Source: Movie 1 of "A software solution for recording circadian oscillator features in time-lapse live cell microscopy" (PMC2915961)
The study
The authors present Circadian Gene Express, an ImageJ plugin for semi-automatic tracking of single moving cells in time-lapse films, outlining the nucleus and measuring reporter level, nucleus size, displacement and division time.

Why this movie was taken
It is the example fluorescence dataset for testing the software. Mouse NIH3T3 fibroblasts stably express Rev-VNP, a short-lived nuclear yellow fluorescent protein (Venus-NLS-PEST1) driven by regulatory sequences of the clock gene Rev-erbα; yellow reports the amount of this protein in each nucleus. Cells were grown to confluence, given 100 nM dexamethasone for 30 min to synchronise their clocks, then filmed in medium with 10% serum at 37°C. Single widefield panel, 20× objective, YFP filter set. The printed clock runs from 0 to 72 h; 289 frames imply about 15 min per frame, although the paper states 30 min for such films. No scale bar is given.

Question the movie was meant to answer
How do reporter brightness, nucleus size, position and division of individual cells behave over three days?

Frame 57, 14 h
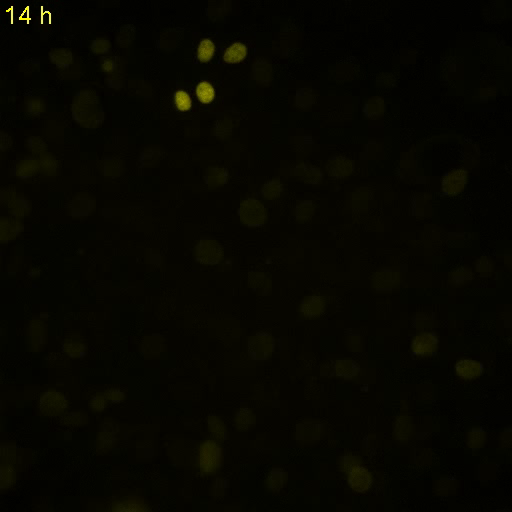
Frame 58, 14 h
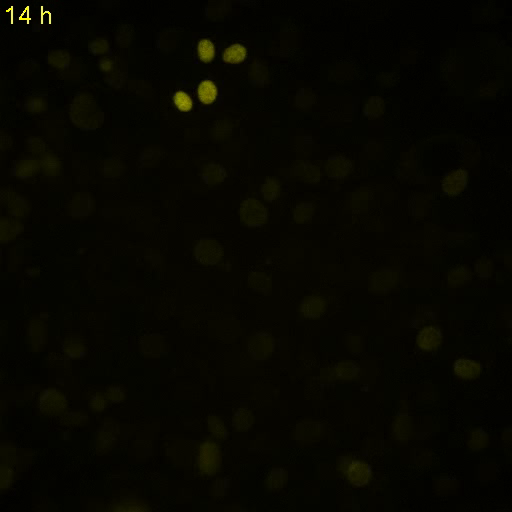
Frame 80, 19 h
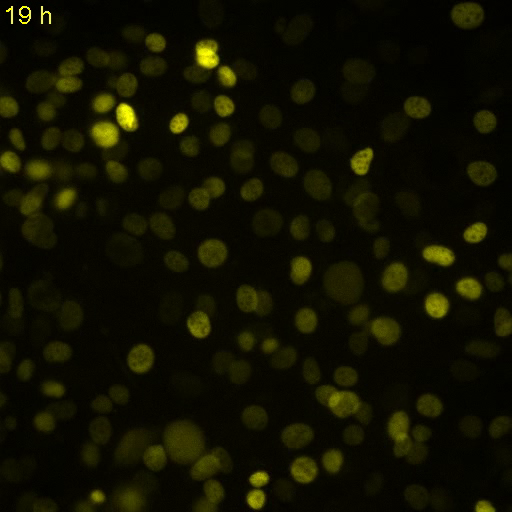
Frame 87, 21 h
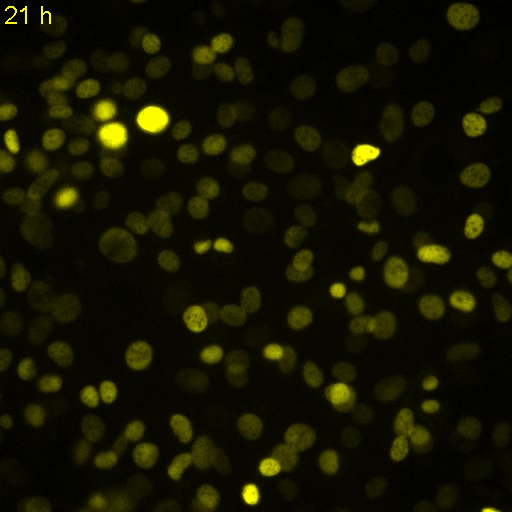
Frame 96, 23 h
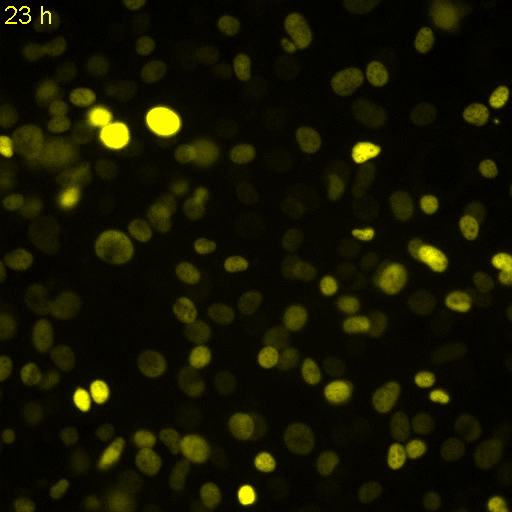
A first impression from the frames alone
The same neighbourhood leads the field by several hours in all three cycles. Peaks noted for leaders near the top fall at about 17 h, 40-41.5 h and 64-66 h, roughly daily, while the field peaks near 23 h and 48 h and is still rising at 72 h. The lead is thus kept across divisions and movement, as if phase were inherited in a clone or set locally. Dexamethasone should have erased most phase differences, so a lead of about 6-7 h that neither grows nor shrinks much needs an explanation. Continuity of lineage is not established by eye.

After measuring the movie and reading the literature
Early clock timing persists in a few cells
Much of the early brightening near the top in the first two daily cycles comes from four nuclei born of two neighbouring mothers, and at least three of these keep their early timing themselves or through their daughters; whether the place also matters cannot be settled.

The first reader saw that nuclei near the top, left of the midline, brighten before the rest in each daily cycle, and asked whether early timing is inherited or set by the place. The region is early in two of three cycles. In the third its lead is not significant, and early nuclei occur elsewhere.

Nuclei were tracked through the dim troughs and timed by half-rise. In cycle 1, four nuclei peak at 17-18 h against a field median of 22.25 h; in cycle 2, four peak near 40.5 h against 46.75 h. Half-rise leads are about 5 h. By cycle 3 three followed nuclei lead by 2.6-5.6 h, one of uncertain identity.

Label-checked crops show where they come from. Two neighbouring mothers divide near 11.75 and 13 h, giving all four cycle 1 leaders. Two of the four are followed securely to early timing in cycle 2, one undivided and one through its two daughters. A third is likely; the fourth disappears behind a bright nucleus. Sisters differ by 0.25-0.75 h in three pairs. So at least part of the repeat is the same cells and their daughters, which is what is seen.

What is not settled is the place. The two mothers' kinship is unknown. Removing their descendants abolishes the regional lead, but they were picked for being early, so that test is partly circular. Counting each division as one unit leaves the cycle 2 lead (p=0.014); counting the whole group as one leaves none in any cycle (p=0.23-0.46), although weak neighbour similarity remains in cycles 1 and 3 (p about 0.02-0.05). A modest local effect, or unseen kin, is not excluded.

Nor is persistence automatic. Outside the group, rank order persists between cycles (rho 0.67, n=20; 0.50, n=27), yet only three of six early nuclei kept more than two hours' lead. The film cannot show mechanism or why dexamethasone left these cells early. Their reporter peaks 4-6 h after division, close to the 5 h published for NIH3T3 cells, but the signal was already rising before division in two cases.

All four source figures and the text were read: phase spread is plotted, position and lineage are not. That fibroblast clocks pass time to daughters is the title of Nagoshi 2004, which could not be opened. Movie 2 was not a valid test. The supported part is ordinary clock inheritance in a few cells of one film; the neighbourhood part remains unproven.

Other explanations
1. Local setting, about 15% as main cause. For: two adjacent mothers of unknown kinship were both early; counting each division as one unit, the region still leads in cycle 2 (p=0.014) and marginally in cycle 1 (p=0.072); counting the group as a single unit, weak spatial structure remains in cycle 1 (4-neighbour p=0.041, early clustering p=0.017) and cycle 3 (p=0.043, 0.049), though not cycle 2 (p=0.29, 0.42). A weak cycle 3 top-to-bottom gradient exists (rho 0.26, p=0.01). Unseen kin could also give this. Against: with the group as one unit the region itself is not significantly early in any cycle (p=0.23, 0.46, 0.27), and 5 of 6 other nuclei there in cycle 2 and 6 of 7 in cycle 1 were not among the earliest. The two exceptions are faint track 158 (amplitude 10) and 377.
2. Unrelated early cells by chance, about 10% for cycles 1-2: contradicted by 172 and 70 being followed through; likely contributes to cycle 3.
3. Cell-cycle locking instead of inherited phase: probably a contributor. The 4-6 h delays fit, but 172 leads in cycle 2 with no division seen after 13 h.
4. Optics, focus, scaling or saturation, under 3%: neighbours in the same crop rise hours later.

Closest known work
Nearest opened: PMC4299496 (Bieler 2014, passages): NIH3T3 with Rev-Erb alpha-YFP, thousands of cycles, divisions about 5 h before the reporter peak, 1:1 locking. Same cell type, kind of reporter and delay; passages read do not treat where related cells lie. What is left as new is only a description of one local group in one film.
Nagoshi 2004 (Cell; not opened, seen as a reference title; the source paper says this cell line was made as in it): title states that cell-autonomous oscillators in fibroblasts 'pass time to daughter cells'. A title, not a read test.
PMC4426821 (review, passage): after dexamethasone, subpopulations with 1:1 and 3:2 locking.
PMC7289596 (passages): period, not phase, heritable in fibroblast clones.
PMC3315561 (abstract only): independent persistent fibroblast rhythms.
PMC6299096 (abstract only): sister-cell fates similar and not from proximity, in cancer cells, not clock phase.

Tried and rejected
Regional mean traces on a 4x4 grid: dominated by a few bright nuclei. Automatic sister detection: 5 pairs, median difference 0.25 h against 2.75 h for neighbours, p=0.005, not used because only 146/172 and 64/265 look like divisions. Removing the group and retesting: kept only as partial evidence because the choice is circular; replaced by counting the group as one or several units. Movie 2 failed its own control. Identity of 382 rechecked through frames 171-204: still ambiguous. One guessed paper id was not in the open collection. The idea that 172 loses its lead for lack of division was dropped: one cell, and 381 and 382 showed no fresh division either.

